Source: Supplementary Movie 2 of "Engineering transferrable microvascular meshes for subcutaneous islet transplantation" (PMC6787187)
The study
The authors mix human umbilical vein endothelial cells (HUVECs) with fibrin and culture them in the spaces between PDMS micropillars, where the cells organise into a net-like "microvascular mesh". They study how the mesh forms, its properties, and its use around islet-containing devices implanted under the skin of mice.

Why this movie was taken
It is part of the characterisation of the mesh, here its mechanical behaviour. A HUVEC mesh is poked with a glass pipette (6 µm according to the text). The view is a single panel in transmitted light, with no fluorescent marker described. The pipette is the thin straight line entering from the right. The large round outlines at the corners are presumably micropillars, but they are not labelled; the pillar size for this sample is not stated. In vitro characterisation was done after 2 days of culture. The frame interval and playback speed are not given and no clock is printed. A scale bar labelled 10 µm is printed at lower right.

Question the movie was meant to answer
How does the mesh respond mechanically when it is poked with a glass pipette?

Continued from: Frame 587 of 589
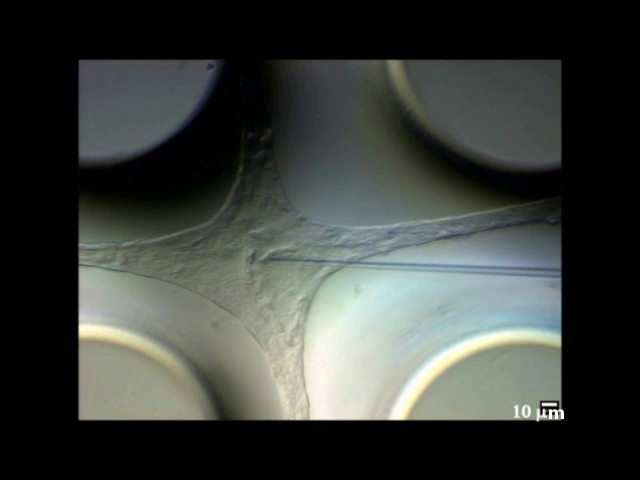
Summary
Endothelial cells and fibrin form a connected, apparently suspended cord network held taut by distant anchors; its tension probably comes from actomyosin contraction and stretched fibrin. In frame 1 the junction has smoothly concave edges, with the pipette already overlapping it. Through frame 399 the push carries the node roughly 125–140 µm by the scale bar, then another 8–9 µm before it stops near frame 440. The load spreads through the whole junction: the right arm straightens and lengthens, the upper and lower arms swing until they lie against their pillars in projection (frames 371–453), and the leading side crumples (frames 251–347). A sling-like band gathers around the tip by frame 371. From about frame 457 the pipette withdraws roughly three times faster per frame than it advanced, and the node and arms follow without visible lag. The buckled edge reopens (frames 507–547), and the packed tissue at the tip spreads apart (frames 527–581). By frame 587 the node has recovered about 90% of its travel, its arms continuous and smoothly curved. Times are frame numbers, since no frame interval is given.

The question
The mesh responds as a cohesive, highly deformable and largely elastic network. It is displaced by much more than the pipette's width, shares the load among its arms, shows no visible tear and regains nearly its original shape (compare frames 1, 251, 399, 527 and 587). At matched tip positions on push and withdrawal (frames 161 and 547, 251 and 507), the upper-edge kink, inner corner and far right arm lie within about 3 µm of each other along the push, so there is little visible hysteresis. The tip never leaves the node and stops short of its first position by roughly 12–16 µm, which accounts for most of the node's remaining offset of about 12 µm; the pipette and the upper edge also end about 5–6 µm to one side. The offset therefore need not be permanent. Tissue following the tip would also result from adhesion, though the opening gap ahead of it (frames 563–581) and the straight, shortening right arm weaken that. Part of the node left view near peak load, and stiffness, viscosity and strength were not measured.

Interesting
1. A dark pucker lies just ahead of the tip in frames 563–587. It occupies nearly the same place, relative to a neighbouring ridge, as an oblique fold seen ahead of the tip at frames 30–75, so it may be a pre-existing fold that closed and reopened. It now looks steeper and extends further, so some lasting compaction or local damage is still possible. Confidence is low. Withdraw the pipette fully, then image labelled fibrin, VE-cadherin and a viability dye over time.

2. The visible right arm lengthens by roughly 20–25% between frames 57 and 453, of which about 10% falls between frames 251 and 399, and returns to its earlier length by about frame 581. Reversible fibre alignment and tensed cells could both store this strain. In smooth-muscle microtissues of collagen and fibrin, living cells shielded the matrix from plastic yielding, which became more evident once the cells were lysed (PMC5037370), so active cells could help to restore the length here. Confidence is high for the stretch and low for its source. Use a calibrated force probe on meshes with myosin inhibited, and on decellularised meshes, while imaging fibrin.

3. The leading side buckles, then reopens into concave curves, while the trailing arm stays straight. This suggests cords that carry tension well but compression poorly, with pretension restoring the shape; fibrin gels likewise stiffen when extended and soften when compressed (PMC4725936). Confidence is moderate; tilt in depth could contribute. Cut single arms by laser and measure recoil, with three-dimensional imaging during a poke.

